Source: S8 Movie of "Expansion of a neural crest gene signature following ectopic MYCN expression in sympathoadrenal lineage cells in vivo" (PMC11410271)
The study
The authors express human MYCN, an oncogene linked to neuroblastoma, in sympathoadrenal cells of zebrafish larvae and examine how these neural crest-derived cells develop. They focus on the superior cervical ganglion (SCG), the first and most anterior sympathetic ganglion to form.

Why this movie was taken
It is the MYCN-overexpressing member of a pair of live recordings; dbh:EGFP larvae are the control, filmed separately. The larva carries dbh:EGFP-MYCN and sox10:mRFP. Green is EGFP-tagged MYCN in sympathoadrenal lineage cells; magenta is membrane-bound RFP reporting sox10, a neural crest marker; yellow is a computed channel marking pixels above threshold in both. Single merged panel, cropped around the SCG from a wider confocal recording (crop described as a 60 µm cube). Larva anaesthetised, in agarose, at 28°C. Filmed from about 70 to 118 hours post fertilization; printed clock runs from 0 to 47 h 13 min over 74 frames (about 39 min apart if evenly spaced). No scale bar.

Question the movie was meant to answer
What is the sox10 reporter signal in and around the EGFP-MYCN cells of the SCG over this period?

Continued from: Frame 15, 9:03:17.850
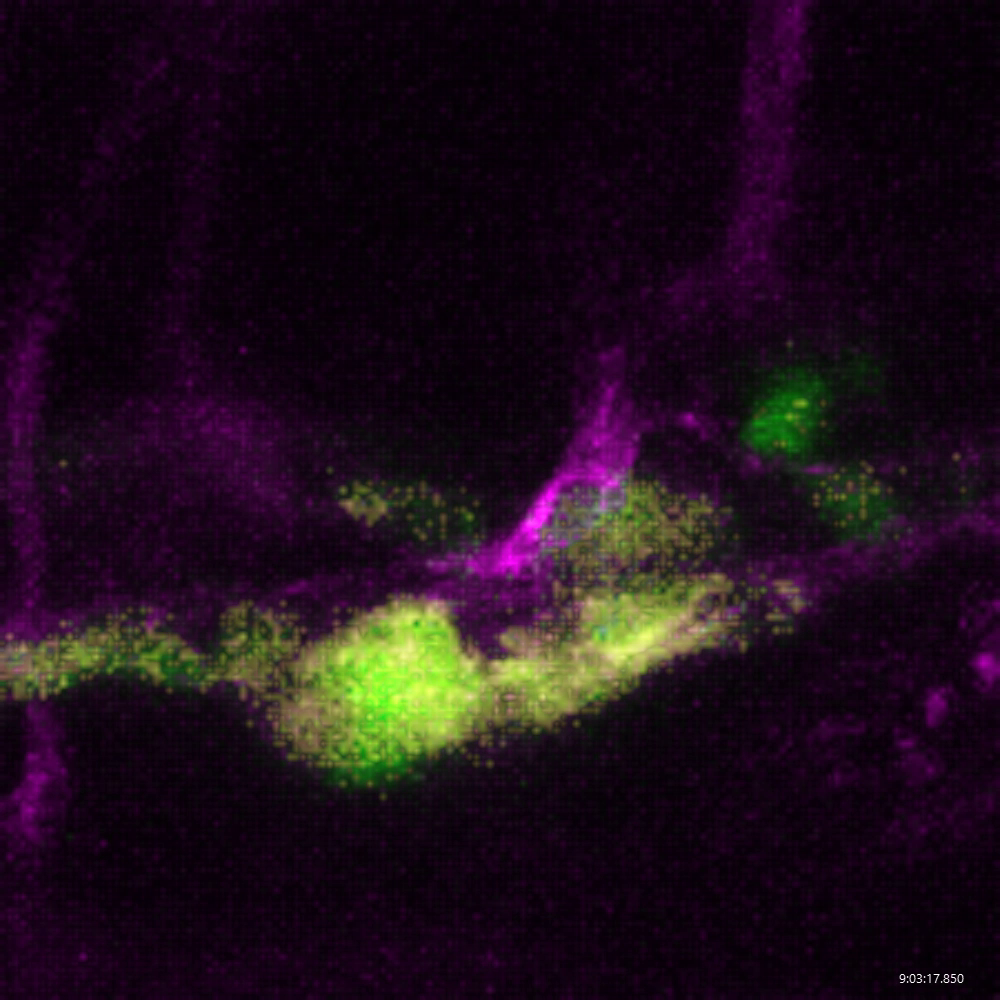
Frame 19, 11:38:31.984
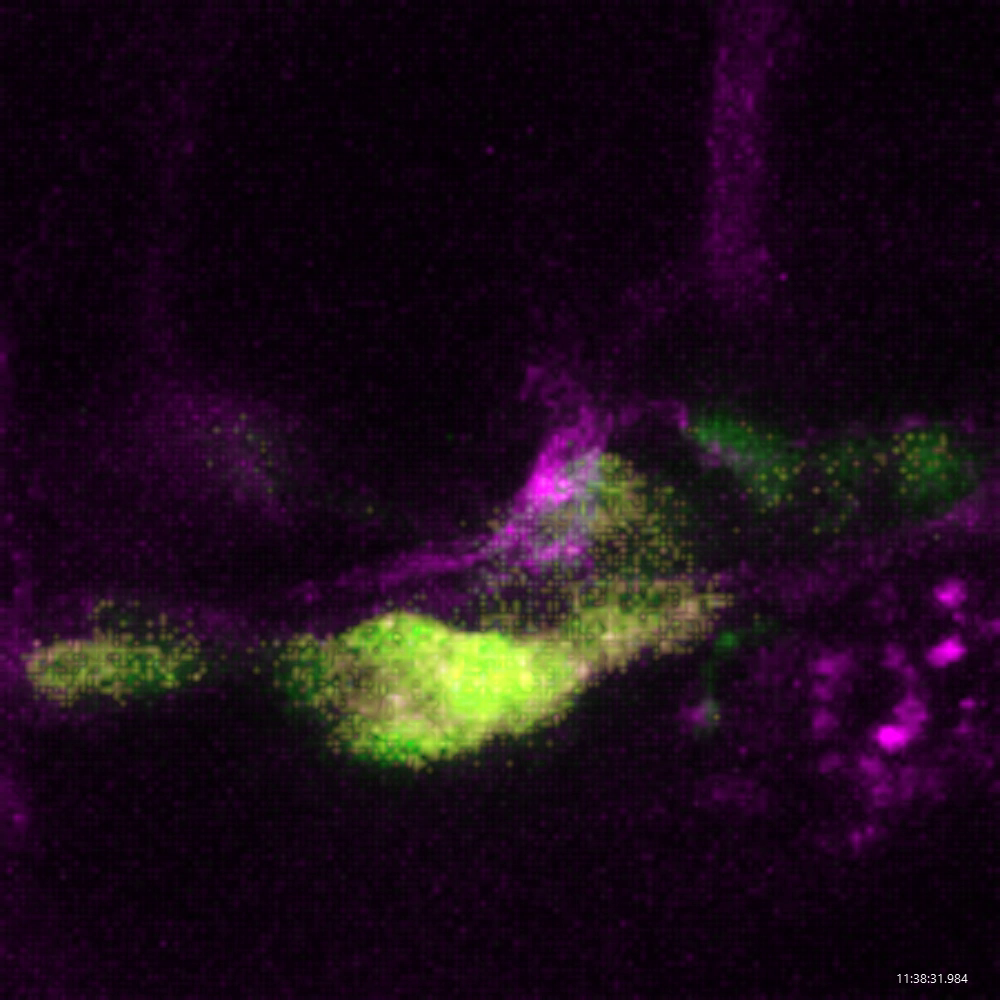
The ganglion's cells repack at the junction between its lobes. A small EGFP-MYCN-rich domain appears there by 9:42 and grows into a broad, rounded region against the larger lobe by 10:59, while the smaller lobe becomes dimmer. Cells have probably moved inward or into view; no division is visible. At the opposite end, the speckled chain breaks, isolating a double-positive group. The main mass still shows no clear loss of sox10 reporter.

EGFP from the nearer faint group advances stepwise, rounding up beside the sox10-positive branch, then straddling its base and ending as sparse signal in the gap before the ganglion. This strengthens migration along glia or precursors, but it fades without visible entry. The far EGFP-positive cell elongates again, its tip meeting a thin mRFP filament from the branch, consistent with contact-guided exploration. Thin EGFP processes with little mRFP appear beyond the smaller lobe, possibly neurites.

Bright mRFP-channel granules also gather beyond the ganglion. In the wider recording of this larva they line a tube with a dark lumen that runs beneath the ganglion, probably the kidney's proximal tubule, which in other work already takes up filtered tracers at 72 hpf (PMC4383555). They probably report uptake or autofluorescence rather than sox10 activity.

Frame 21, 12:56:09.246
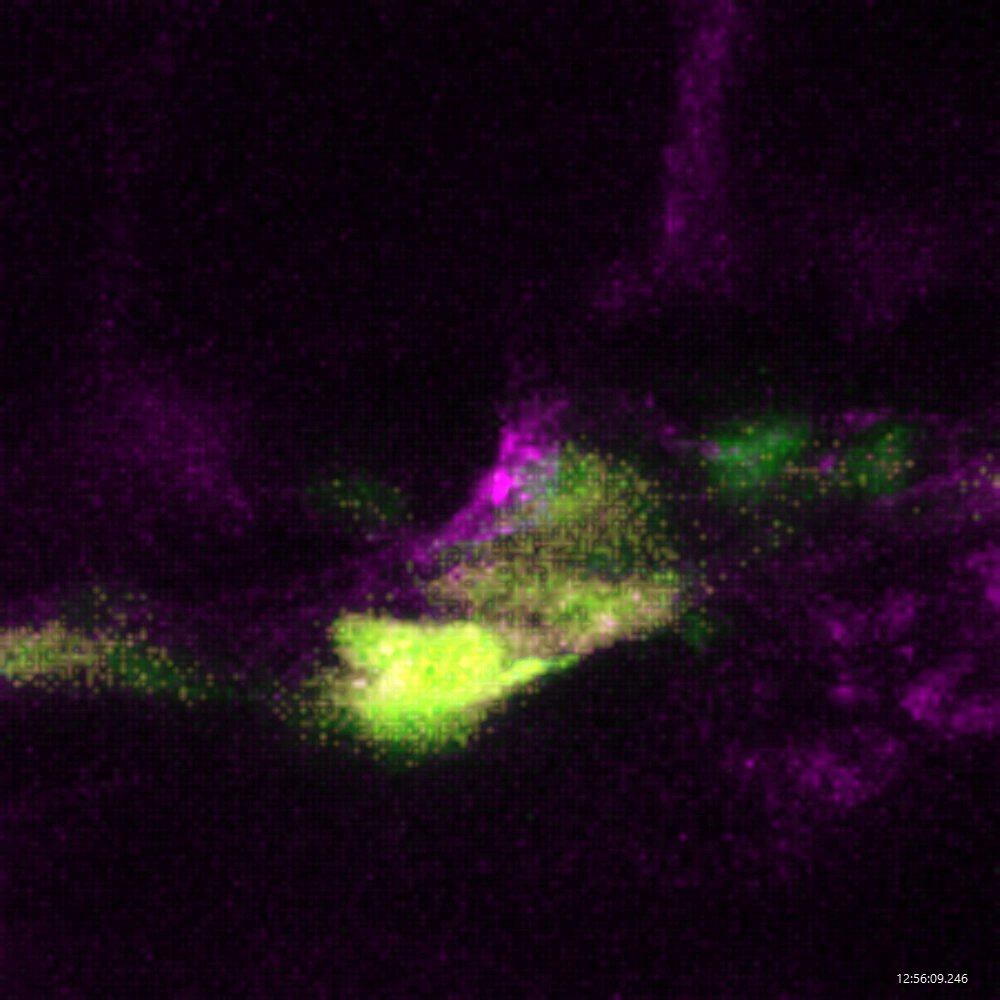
The ganglion broadens toward the sox10:mRFP-lined branch while its brightest cells compact. The gap before the ganglion, which held only sparse EGFP-MYCN, fills in two successive steps until the patch at the branch base and the smaller lobe form one continuous double-positive sheet. This revises my reading that the patch faded without entry: cells may be joining along the branch, although a deeper plane or tilt could reveal cells already there. The sheet is fainter and more mixed than the EGFP-rich core, so glial overlap remains possible.

The larger lobe pulls in from its nerve-cord end, leaving a faint EGFP trail toward the isolated group, and its rich domains merge. A thin EGFP-rich tongue then appears along its outer edge, under the smaller lobe, perhaps a flattened cell.

Across the branch, a faint EGFP patch lies closer to it, again leaving diffuse mRFP behind. The far cell rounds up where the mRFP filament meets it, pausing its exploration. No clear sox10 reporter loss appears.

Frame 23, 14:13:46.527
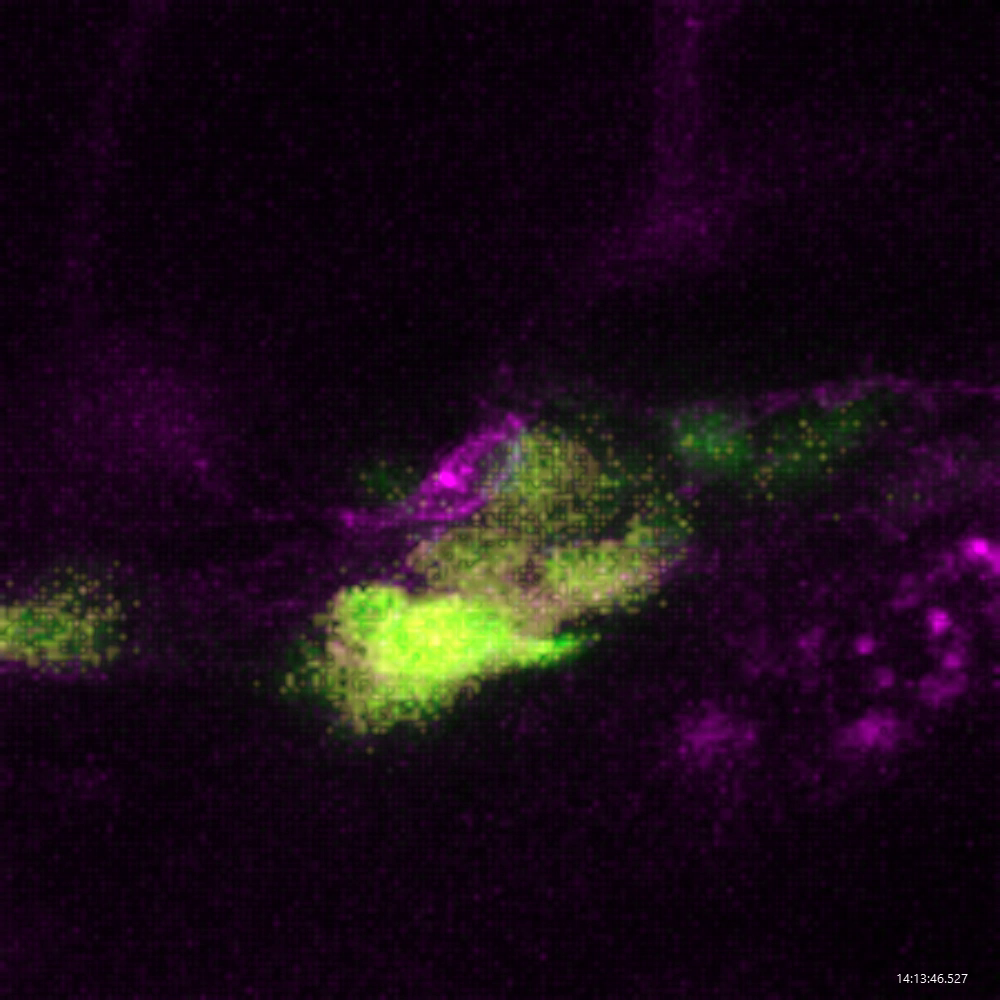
The ganglion holds its broadened form, which makes a passing tilt a less likely explanation for it. The sheet stays in contact with the core for 78 minutes while resolving into cell-sized domains: a rounded patch against the sox10:mRFP branch and an EGFP-MYCN-richer, lens-shaped smaller lobe, bordered by a more mRFP-tinted band. These are probably individual cells packing side by side; none divides visibly. The EGFP-rich tongue persists, briefly thickening, so it is probably a real flattened cell or extension.

At the branch base, mRFP now outlines a tapered, spindle-like profile with little EGFP inside. This partly revives my earlier membrane reading: it may be a glial or precursor cell on the nerve, curved against its EGFP-positive neighbour. Such contact could add false overlap along the border.

The faint EGFP patch across the branch again moves closer, nearly touching it, while diffuse mRFP stays behind, supporting migration. The isolated group loses its trail toward the core, weakening that connection. The main mass stays double-positive.

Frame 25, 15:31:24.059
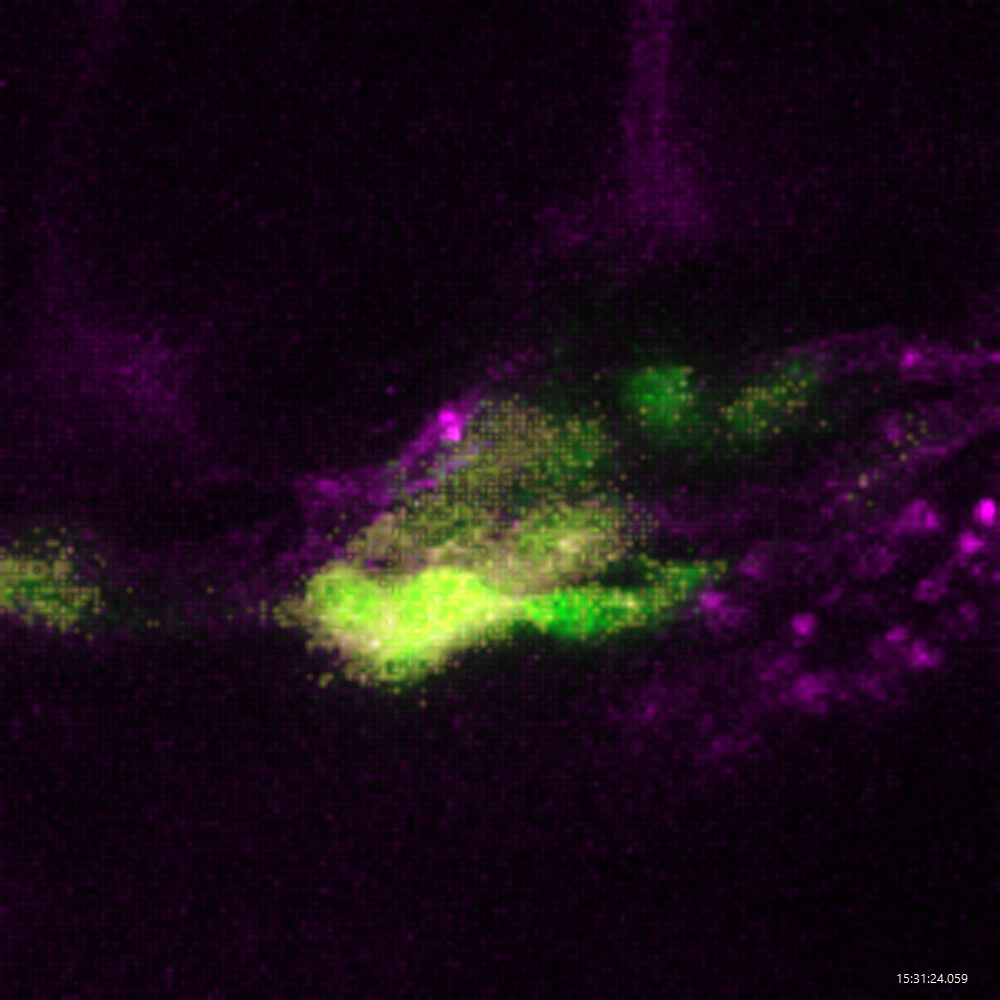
An EGFP-MYCN-rich cell probably begins moving out along the ganglion's outer edge. The tongue swells into a cell-sized body and sends a fine process toward the granule-lined tube, probably the kidney tubule, that lies beside the ganglion. The body then lengthens in that direction, and the process thickens until its tip nears the granules, while a neck still joins the body to the core. Process first and body following suggests exploration or early migration, but a neuron extending a neurite would look similar. What guides it is not shown.

This body carries less than half the mRFP of similarly EGFP-rich parts of the ganglion, and about half of it scores as overlap against more than four-fifths of them. It is the clearest candidate so far for a cell with little sox10 reporter, although an interior with little membrane could also read this way. I cannot tell whether it lost mRFP or always had little; cells inside the mass may instead gain overlap from membranes lying above or below them.

The sox10-positive spindle narrows as the double-positive sheet spreads against it, and the faint patch across the branch disappears without a visible crossing. The main mass keeps both reporters.

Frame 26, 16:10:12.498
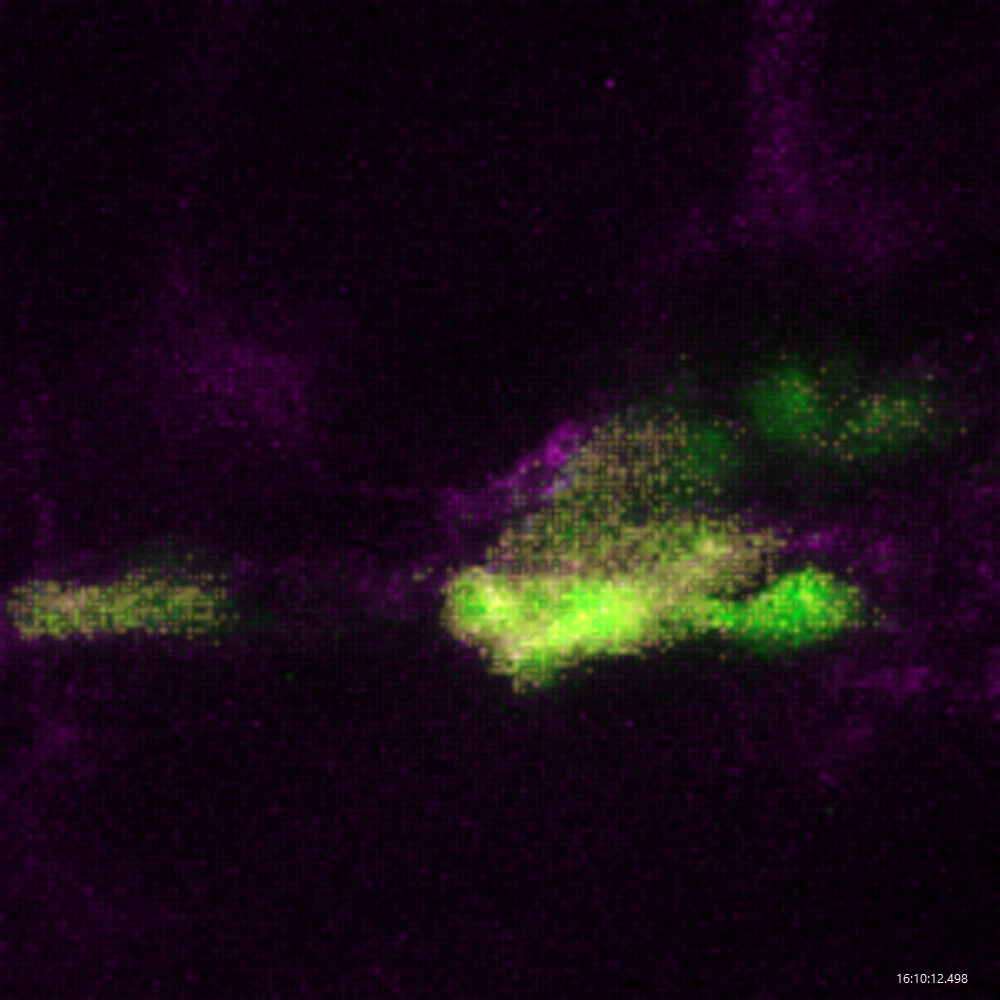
The EGFP-MYCN-rich cell at the ganglion's outer edge probably moves further out by shifting its body into its own process. With the drift of the whole field allowed for, its rounded body has moved about one body length, to where the process had reached, while the leading tip has barely advanced and the neck to the core has become thinner and more speckled. This sequence favours migration over simple neurite growth, though the neck shows it has not separated. The granules it approached leave the cropped view, but in the wider recording the tube remains and the cell's tip lies over it.

Overlap pixels sprinkle the body and its rim, yet its mRFP has not risen: it stays below half that of similarly EGFP-rich parts of the ganglion. The cell therefore still looks poor in sox10 reporter, and some of its sparse overlap may come from a thin mRFP strand beside it.

In the core, a rounded EGFP-rich domain separates from an elongated one, probably neighbouring cells or nuclei repacking. The core, sheet and isolated group remain double-positive.

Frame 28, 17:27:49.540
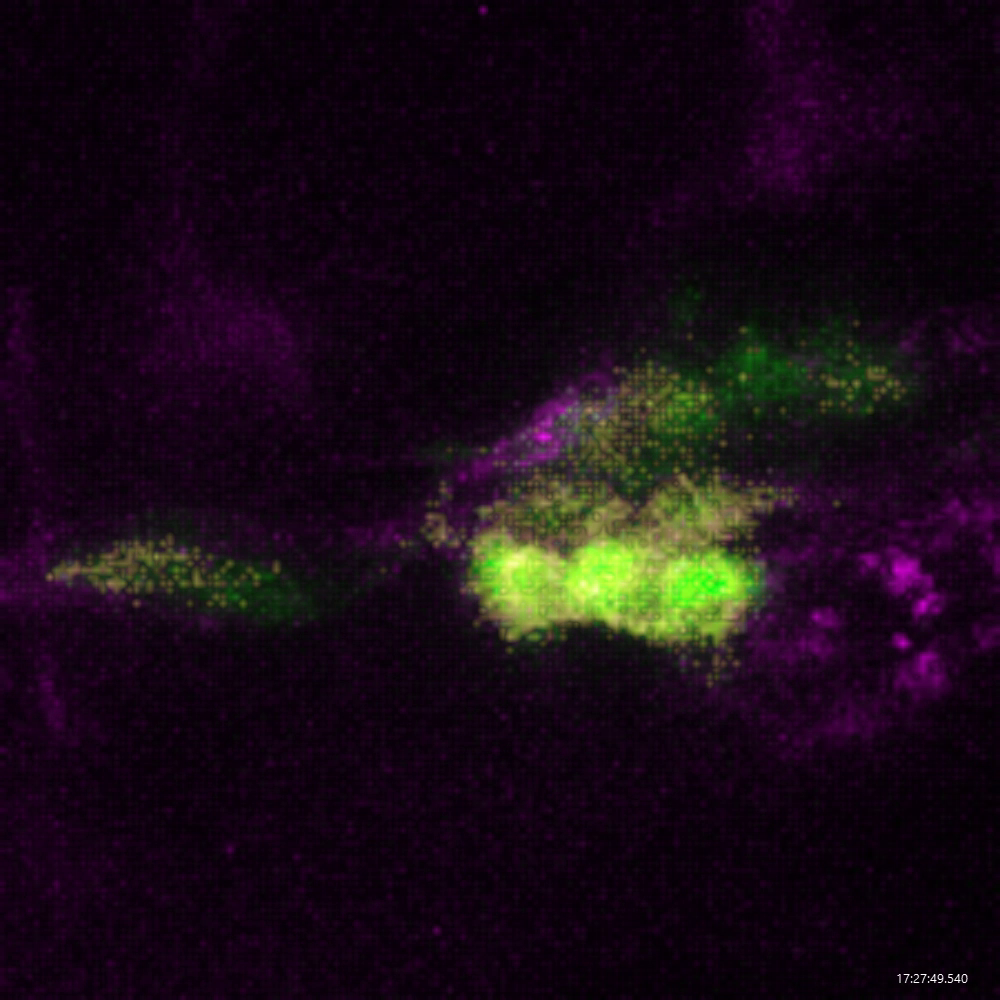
The EGFP-MYCN-rich cell at the ganglion's outer edge pulls back instead of leaving, so my migration reading should become reversible exploration. Most of its body returns within the first 39 minutes as the thin neck broadens into a double-positive junction, leaving a small knob that is then absorbed. The attached neck may have served as a tether.

The core shortens from both ends into three rounded, EGFP-rich domains, probably cells or nuclei pulled together by adhesion and cortical tension; I see no division. The returning cell now has an EGFP-rich centre and a double-positive rim, and the mRFP measured over it about doubles as soon as it is back against the mass. New sox10 reporter would have to be made very quickly to do this, so overlying or neighbouring membranes probably supply much of the gain. Overlap inside the crowded ganglion therefore need not belong to each EGFP-positive cell.

A sparse gap begins to separate the branch-side patch from the lobe beneath it. The isolated group tapers and loses overlap pixels, and the tube's mRFP granules return to view beyond the ganglion; neither shows sox10 switching.

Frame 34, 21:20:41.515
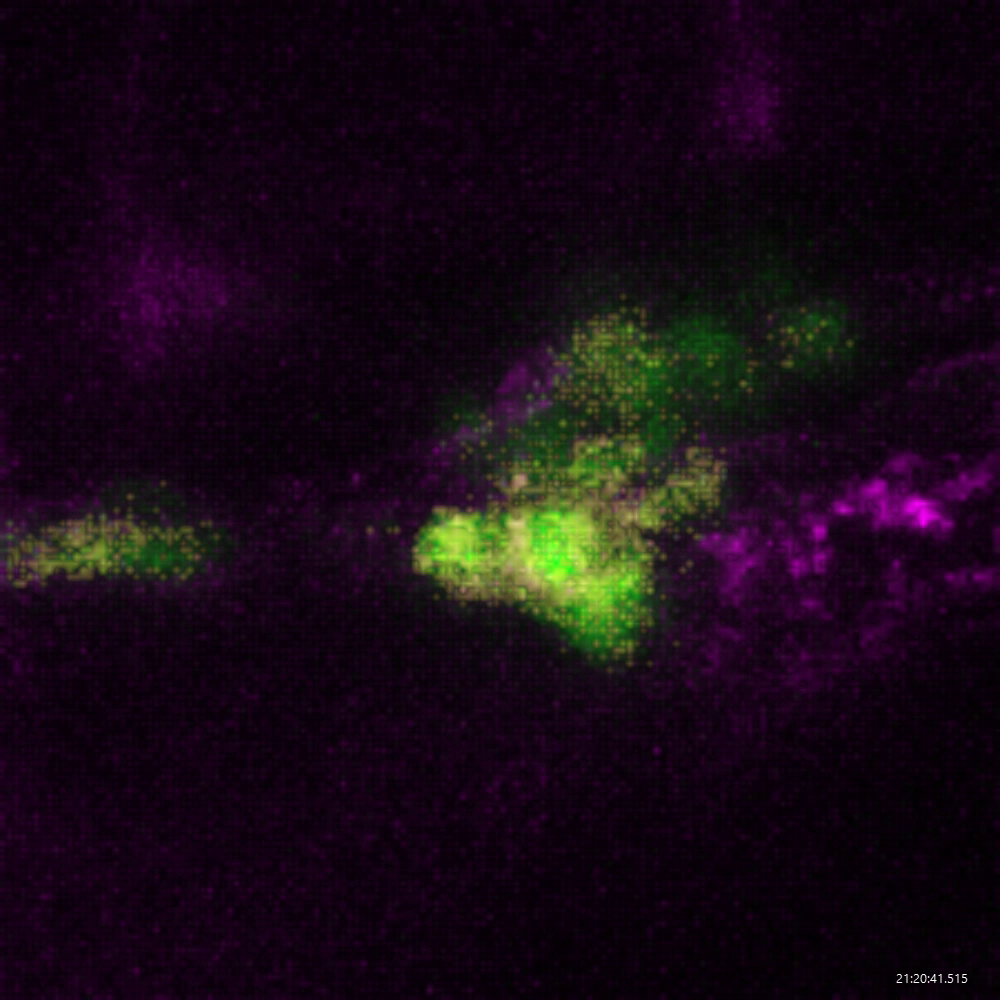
The EGFP-MYCN-rich cell that had pulled back into the ganglion probably crawls around its neighbour. It briefly draws out a pointed edge toward the mRFP granules, rounds up again, and over the last two hours swings beneath the central rich domain, turning the row of three into a bent cluster. Its attachment throughout fits adhesive cell rearrangement, although tilt could exaggerate the swing; I see no division.

An mRFP-tinted seam now separates the other two rich domains, consistent with membrane reporter at their contact. Overlap thins, from about three-fifths to half of the EGFP-positive area, and it also falls among moderately bright pixels of equal EGFP, while the EGFP area does not shrink. This suggests weaker mRFP rather than lost EGFP-MYCN, but not its cause.

The gap beneath the branch-side patch fills with faint EGFP carrying few overlap pixels, so that separation was temporary. The isolated group also divides and then reconnects, arguing against lasting dispersal. The wider recording shows the granule-lined tube lying against the ganglion and its granules becoming sparser behind and denser beside it. In other work, collective migration of tubule cells forms the kidney's proximal convolution (PMC3399848), so this is probably kidney remodelling next to the ganglion.

